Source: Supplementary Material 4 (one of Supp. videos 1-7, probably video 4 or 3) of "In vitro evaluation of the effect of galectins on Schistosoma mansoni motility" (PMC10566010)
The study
The authors keep adult pairs of the parasitic trematode Schistosoma mansoni (Puerto Rican strain, recovered from mice about eight weeks after infection) in culture and test whether the sugar-binding proteins galectin-1, 2 and 3 act directly on the worms.

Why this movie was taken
It is part of the motility assay. One adult pair was placed per well of a 24-well plate in serum-free RPMI-1640 and treated for 24 h at 37 °C, 5% CO2, then filmed with a camera on a stereo microscope. The conditions were recombinant mouse galectin-1, 2 or 3 (10 µM), PBS, praziquantel (10 or 100 µM; the known anti-schistosome drug) or its solvent DMSO. Neither the caption nor the frames say which condition this file shows. Single view, transmitted light, no fluorescent marker; colours report nothing specific. No scale bar or clock is given, and the frame interval is not stated.

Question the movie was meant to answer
What are the posture and motility of the worms after 24 h in this condition?

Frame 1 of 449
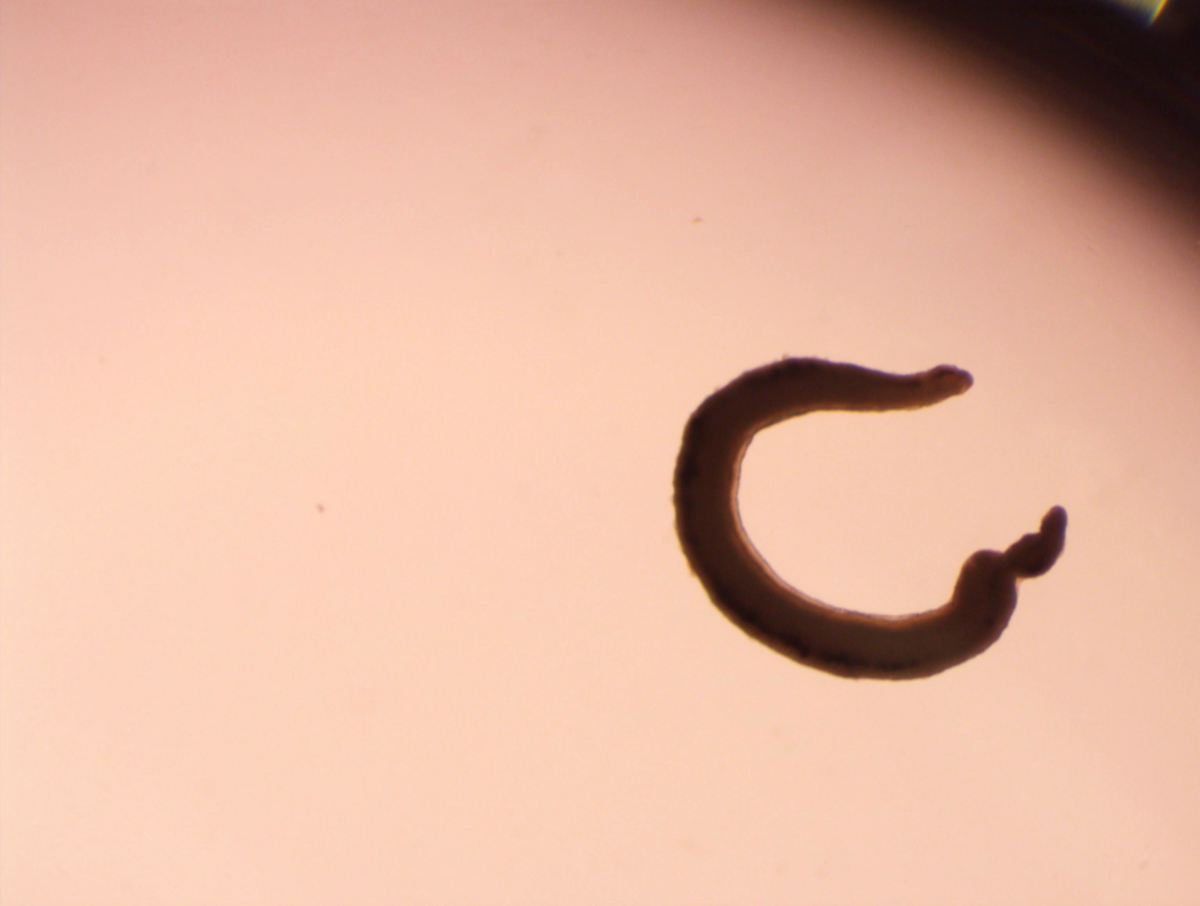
An adult Schistosoma mansoni pair normally lives in mesenteric veins, the broad male folding his flanks into a gynecophoral canal that holds the slender female. Beneath the living tegument, circular, longitudinal and oblique muscles, coordinated by the nervous system, bend and lengthen the body, while oral and ventral suckers grip the vessel wall. The assay asks whether 24 h of treatment has altered this neuromuscular output. Galectins could bind sugars on the tegument; praziquantel, in other work, activates a TRPM channel, causing calcium entry and spastic paralysis [PMC6901322], and praziquantel-exposed males have been described as motionless, contracted half-moons during the first hour afterwards [PMC7846515].

One thick body is visible, probably the male given its breadth and rough convex margin, which would fit a tuberculate dorsal surface. The female may lie in the canal or outside the field; the opaque body does not settle this. The worm holds an open C, with one end tapering smoothly and the other narrowing abruptly into small lobes. Those lobes are very probably the head, with the suckers on the concave side: other worms filmed in the same study carry a similar narrow forebody ahead of a waist and a broader trunk. The smooth end would then be the tail, and the concave side ventral, although no sucker opening is resolved. The outline is intact, without obvious blebbing at this resolution. The curve could be a moment in normal bending or a fixed contraction, so one frame reveals neither motility nor treatment.

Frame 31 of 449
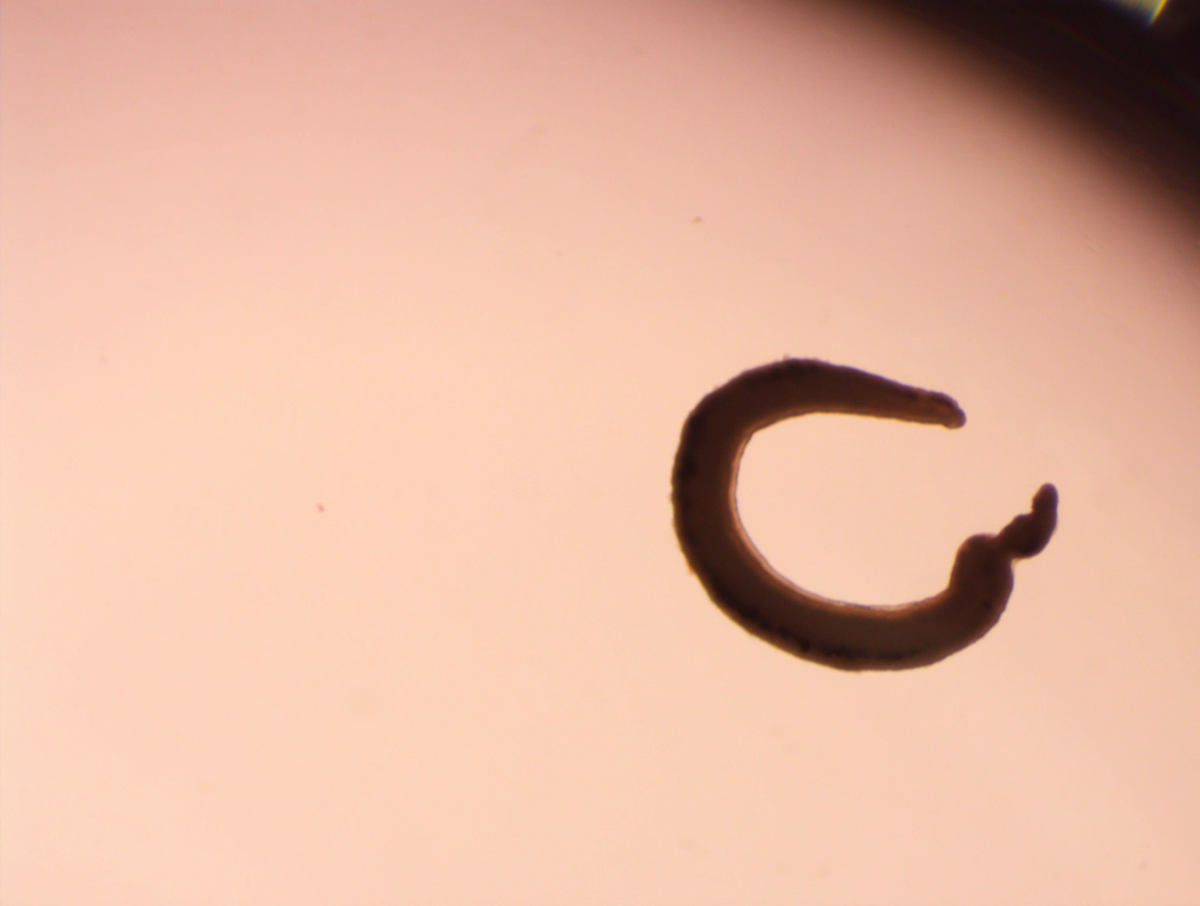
The worm is alive and its body-wall muscle still works: it tightens its C a little by drawing both ends inward. The smoothly tapered end starts with its tip tilted outward, holds nearly still, then straightens and swings progressively toward the concave side. Later the lobed end and the adjoining body also lift inward, while the middle of the body hardly shifts. Specks in the medium stay put, so the worm itself is moving.

Longitudinal muscle along the concave side, perhaps the male's ventral face, probably shortens while the opposite side relaxes. The lobed end keeps its constrictions as it moves, so it may be carried by bending of the neighbouring body rather than reshaping itself. Those narrowings could be normal anatomy around the suckers or sustained local contraction.

This small flexion argues against complete paralysis, but a partly contracted worm could also do it, so the treatment remains unidentified. No female has emerged.

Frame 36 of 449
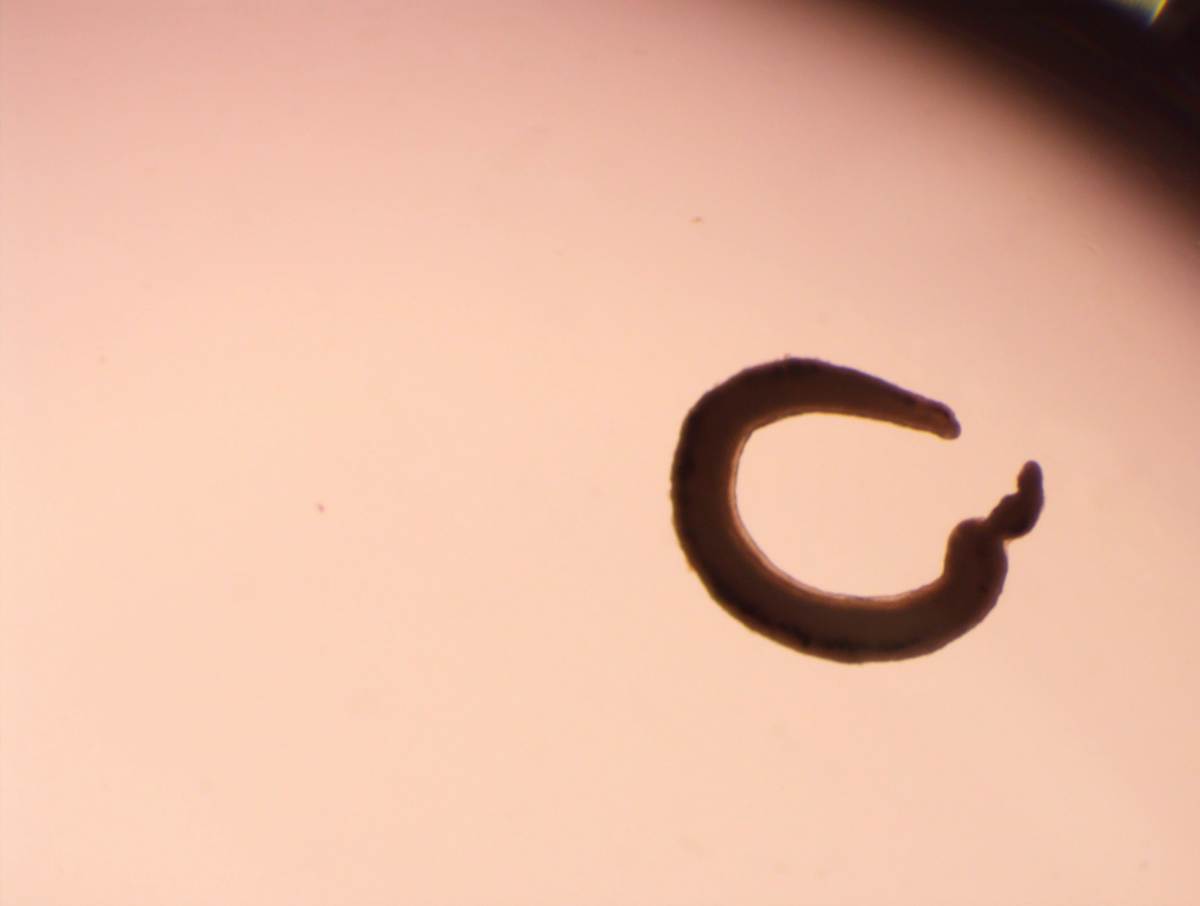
The worm keeps closing its C in one slow, smooth flexion, and the lobed end now does most of the moving. Displacement grows along the body: the convex flank at the far side of the C lifts slightly, the neck of the lobed end moves further, and its tip furthest, while the arc nearest the smooth end stays put. That gradient is what bending spread along the body wall would give, probably through sustained shortening of concave-side longitudinal muscle. The lobes keep their constrictions and are largely carried along, which supports the earlier reading that they are not driving the movement. The smooth end dips inward only a little, and the gap between the two ends narrows by roughly a quarter.

The steady advance shows no twitching or reversal so far. It suggests coordinated, low-amplitude muscle activity, but a slowly building tonic contraction would look the same; relaxation or a reversed bend would help separate them.

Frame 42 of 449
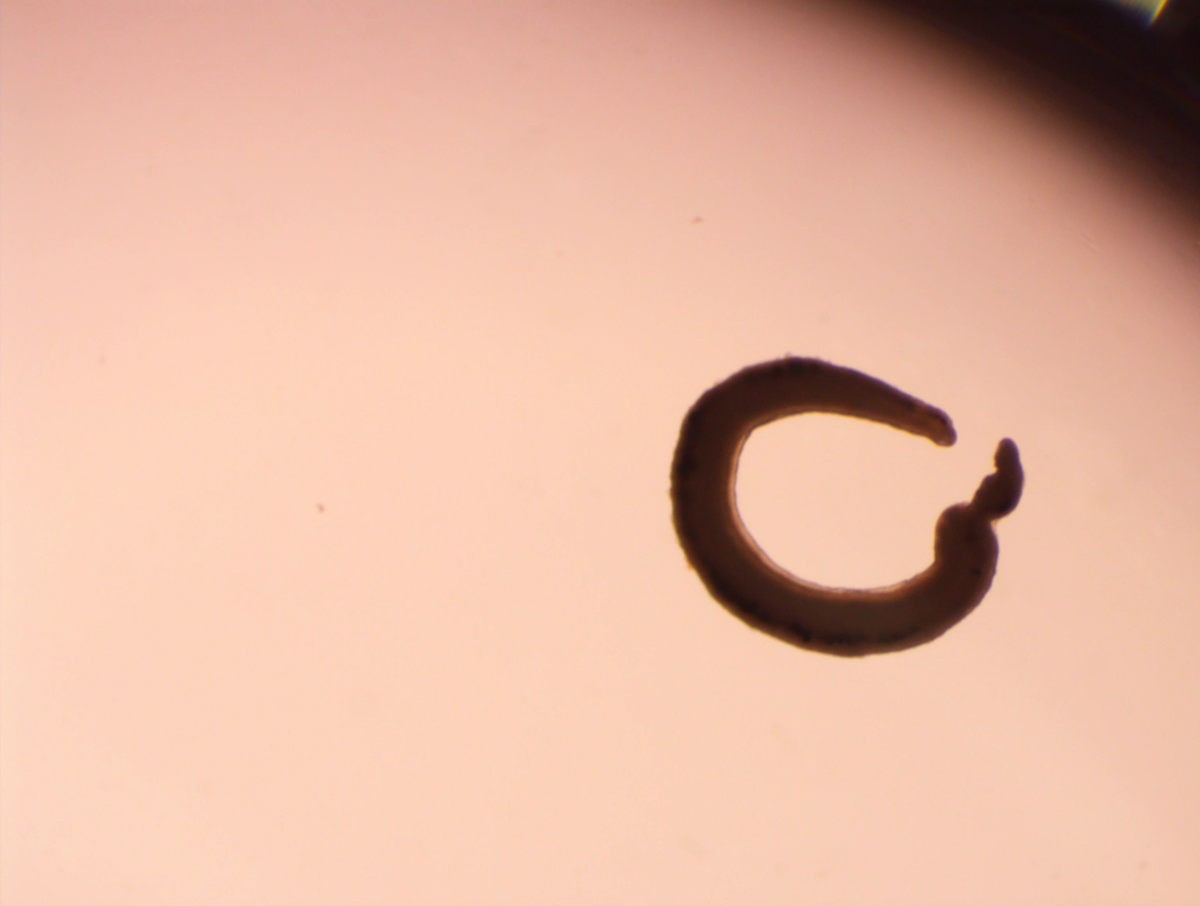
The worm carries the same inward bend further, but the movement slows towards the end of this interval, as if the concave-side longitudinal muscle is approaching the limit of its shortening or its drive is easing off. The lobed end's tip at first makes the fastest advance so far, then only small steps. The smooth end dips slightly early on and then stops. Between them, the two ends close the remaining gap by about two-fifths.

The bending still seems to lie in the body just behind the lobes: that flank lifts a little, the narrow neck follows and the tip travels furthest, while the opposite arc stays anchored. The lobed end also tilts slightly inward, perhaps by flexing at its neck, but its constrictions persist.

Slowing without reversal could be the end of an ordinary flexion stroke or a tonic contraction reaching a plateau. Whether the worm now relaxes will help distinguish them; the treatment still cannot be inferred.

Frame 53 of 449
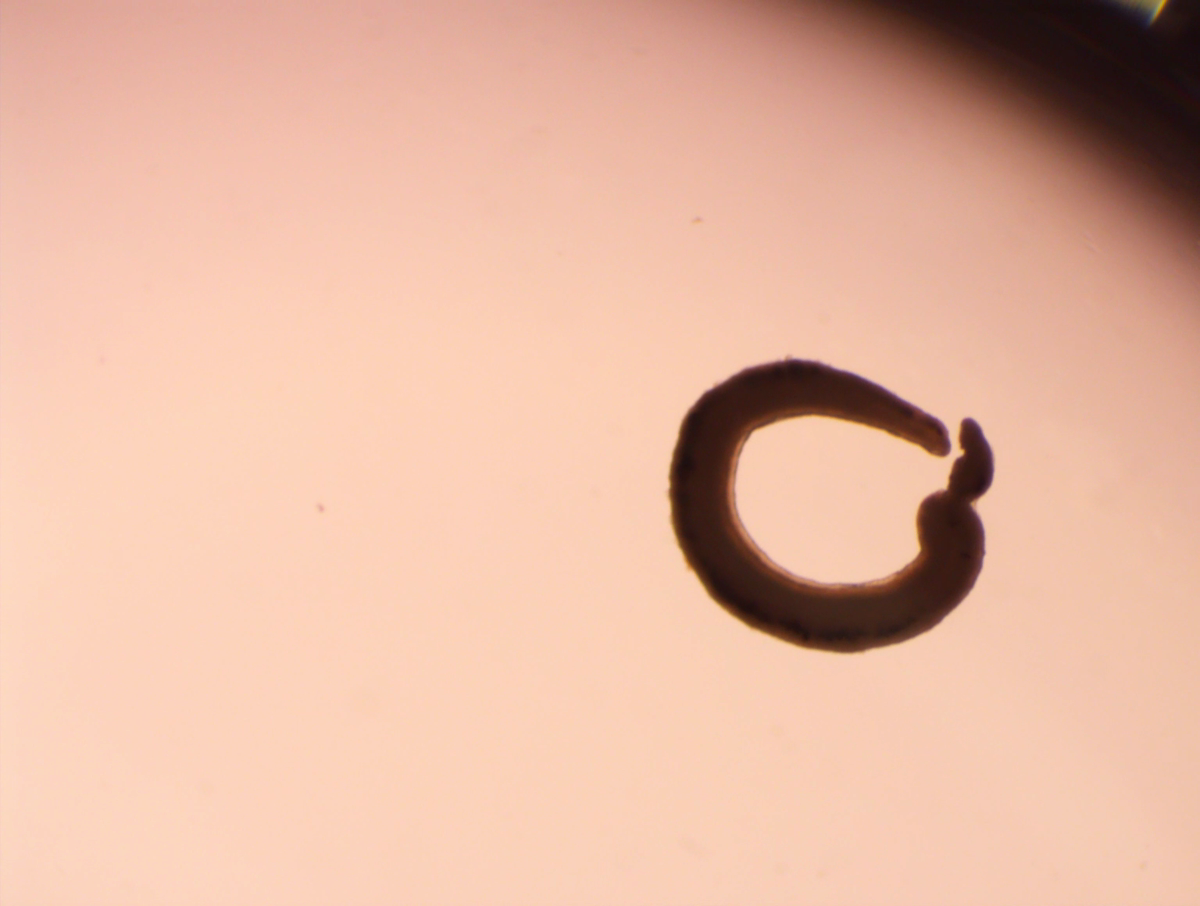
The worm continues its inward flexion at a steady pace, a little over half the speed it had before the lull, and brings its two ends almost together, leaving only a sliver of medium between them. The earlier slowing was therefore not evidence that the muscle had reached its limit or a plateau, although its drive does seem weaker than at the peak.

The lobed end does most of the travelling again, while the smooth tip dips inward more slowly and the opposite arc stays in place. The shoulder behind the lobes also moves inward, so concave-side longitudinal muscle is probably still shortening there and carrying the lobes with it. The narrow neck and notches persist throughout.

A lull followed by renewed movement could mean that neural drive to the muscle fluctuates, though a slow tonic contraction might also progress unevenly. The worm has not yet relaxed or reversed, and its ends show no clear contact, so nothing suggests one has gripped the other. The treatment remains unidentified.

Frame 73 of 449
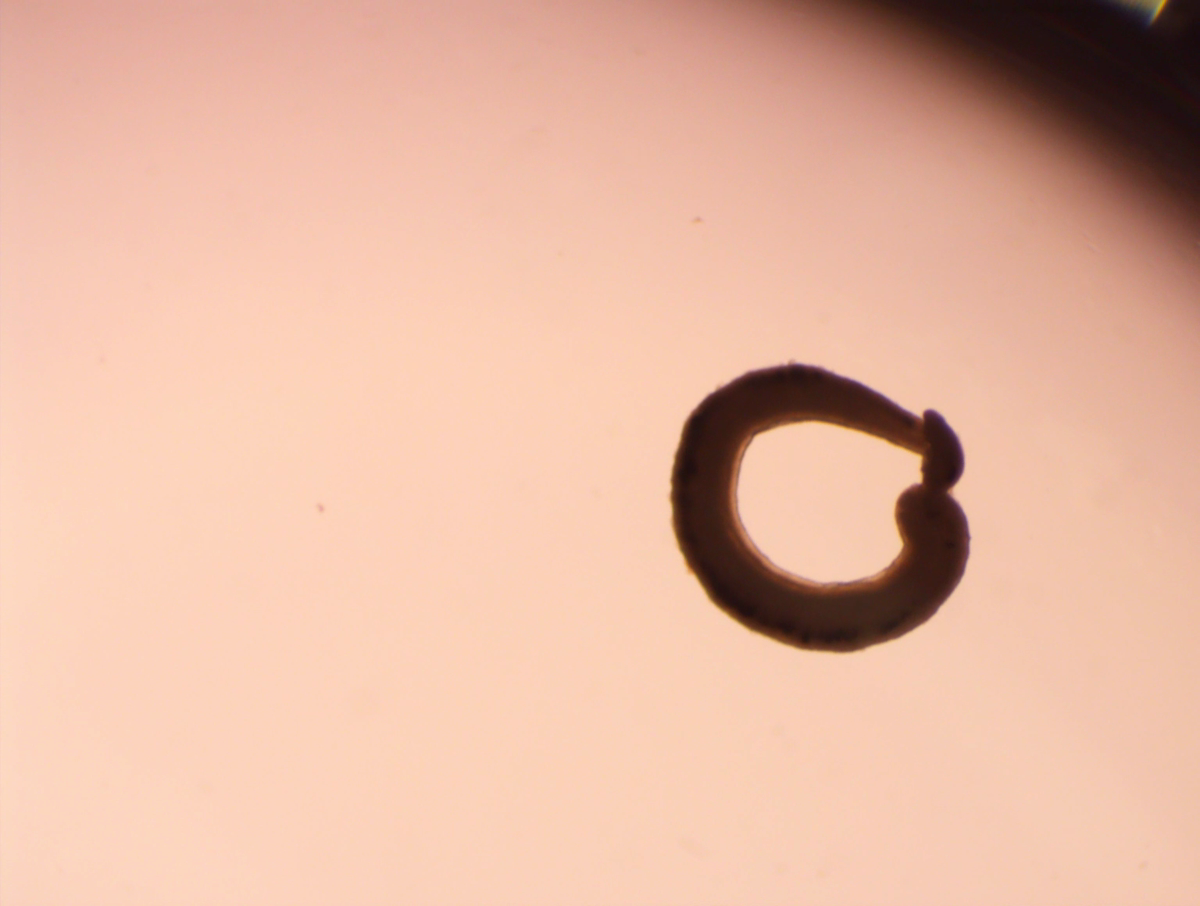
The worm closes its C into a ring: the lobed end swings in until it meets and then covers the smooth tip. The approach is steady at first, nearly halts as the two ends meet, then resumes and is fastest at the close. The pause could reflect tip-to-tip resistance or another dip in neural drive like the earlier lull. As before, the shoulder behind the lobes bends inward and carries the neck and lobes, so concave-side longitudinal muscle is probably still shortening there. The opposite arc holds its place, and the smooth arm only sinks slightly.

Less of the smooth tip is visible now. It probably lies above or beneath the lobe, though being pressed back or retracting would look similar in this single view. If the lobes do bear suckers, one might be gripping the tip, but the frames show no pulling or deformation that would establish it. Muscle activity clearly persists after 24 h, but with no relaxation yet, a normal flexion and a building contracture remain indistinguishable.

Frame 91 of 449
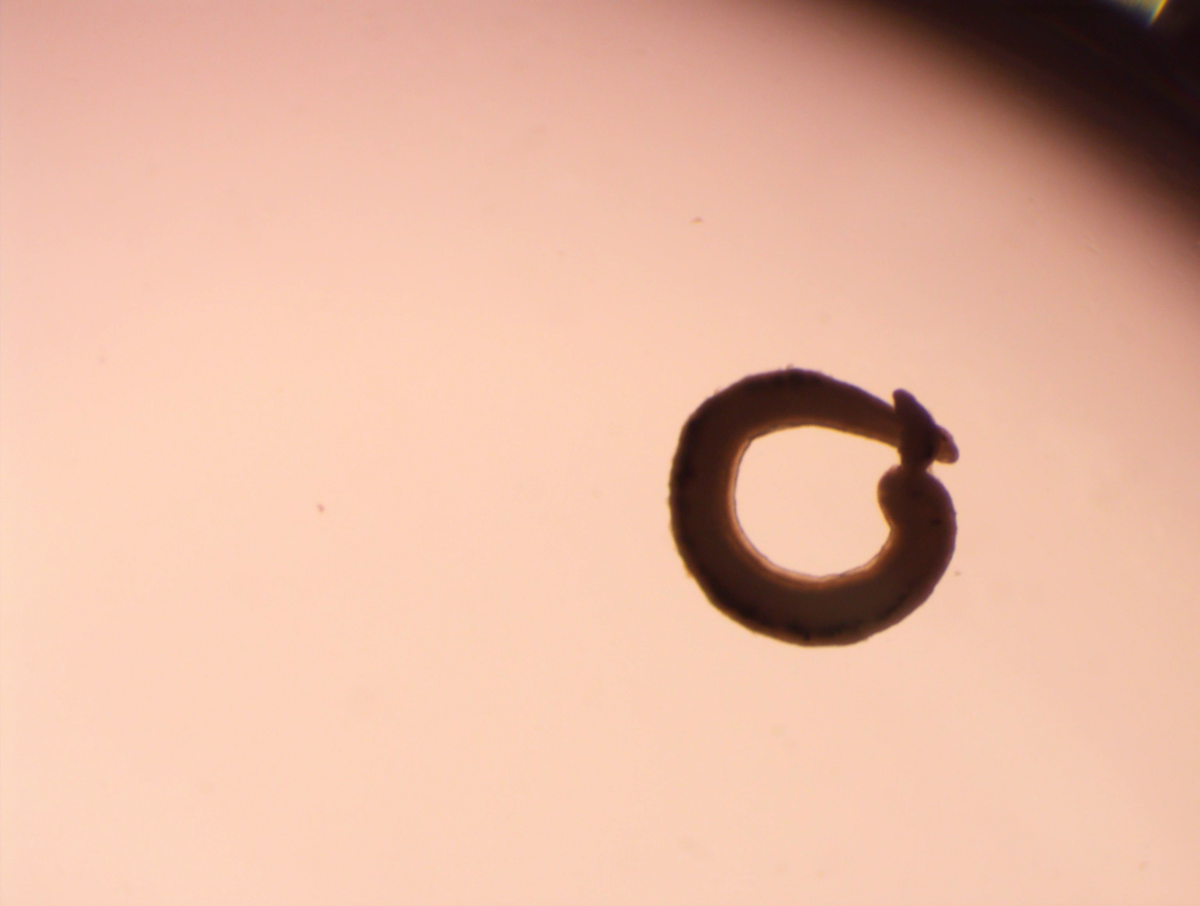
The worm flexes past end-to-end contact: its lobed end slides across the smooth end, so the two arms now cross. As the lobes move inward, a tapered point appears on their outer side and lengthens, in line with the smooth arm. This is most likely the previously hidden smooth tip. It therefore probably lay above or beneath the lobes, weakening the earlier possibility that it had been pressed back or retracted.

The smooth arm stays nearly still while the lobes cross it, which argues against a firm sucker grip or a jam between the ends. The advance is gradual and shows no reversal. The shoulder and adjoining flank also move inward, shrinking the area the ring encloses by about 15%, so longitudinal muscle on the concave side is probably still shortening behind the neck. The worm retains force-producing muscle, but this continued one-way coiling fits either a slow voluntary bend or a tightening contracture. The condition remains unidentified.

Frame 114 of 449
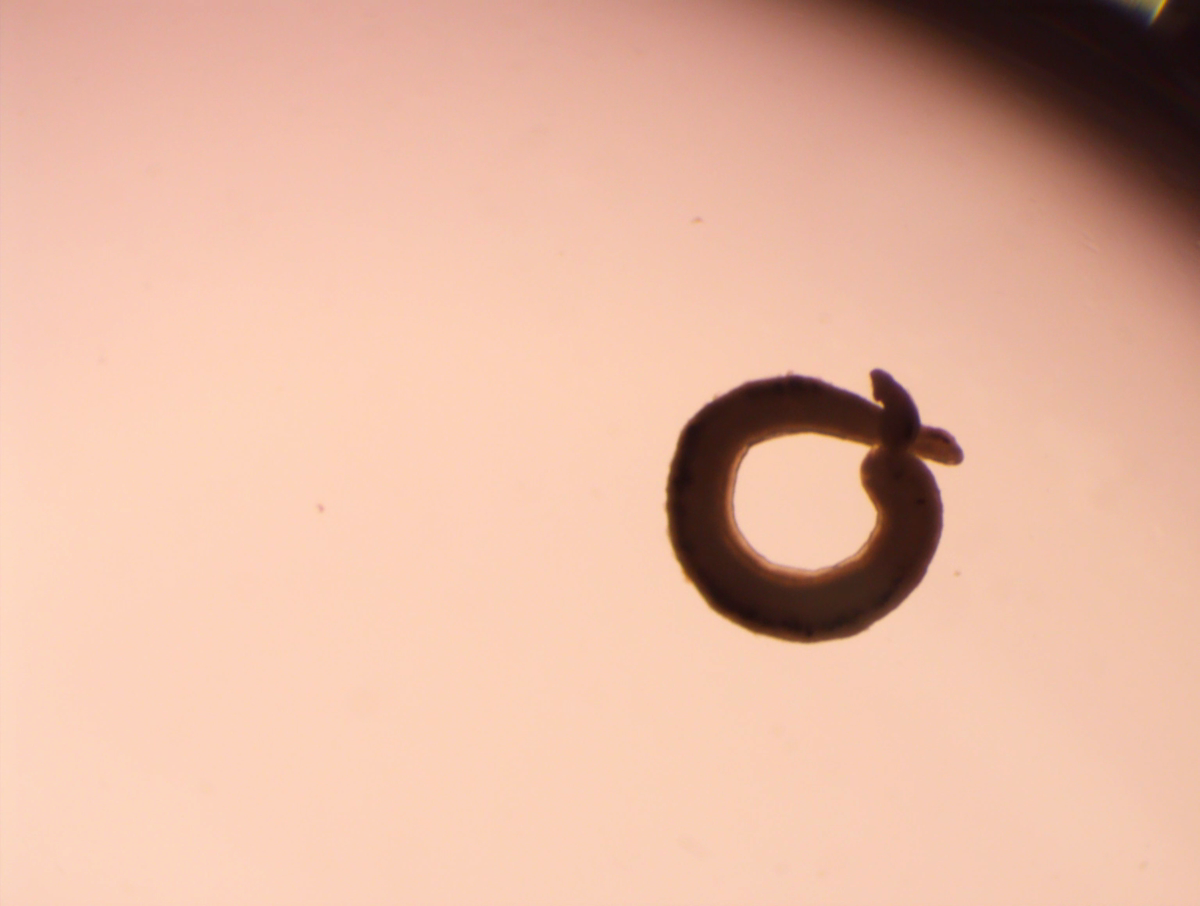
The worm keeps tightening its coil, and its lobed end slides further across the smooth arm at a slow, fairly even pace. The lobed end keeps nearly the same length and tilt as it advances, while the shoulder and flank behind its neck shift inward. It is therefore still being carried, probably by shortening of longitudinal muscle along the concave side. The smooth arm also sinks slightly, so both sides of the ring contribute to shrinking the enclosed space.

More of the smooth tip is now uncovered, and it is slender and unlobed, which confirms that it had been hidden by overlap. As the crossing clears, the lobed end resolves into a narrow, curved piece with a small notch near its tip. That would fit a forebody with an oral sucker, though no sucker opening can be made out.

The ends still slip past each other without visible gripping. With no relaxation or counter-bend yet, slow coiling and a tightening contracture both remain possible.

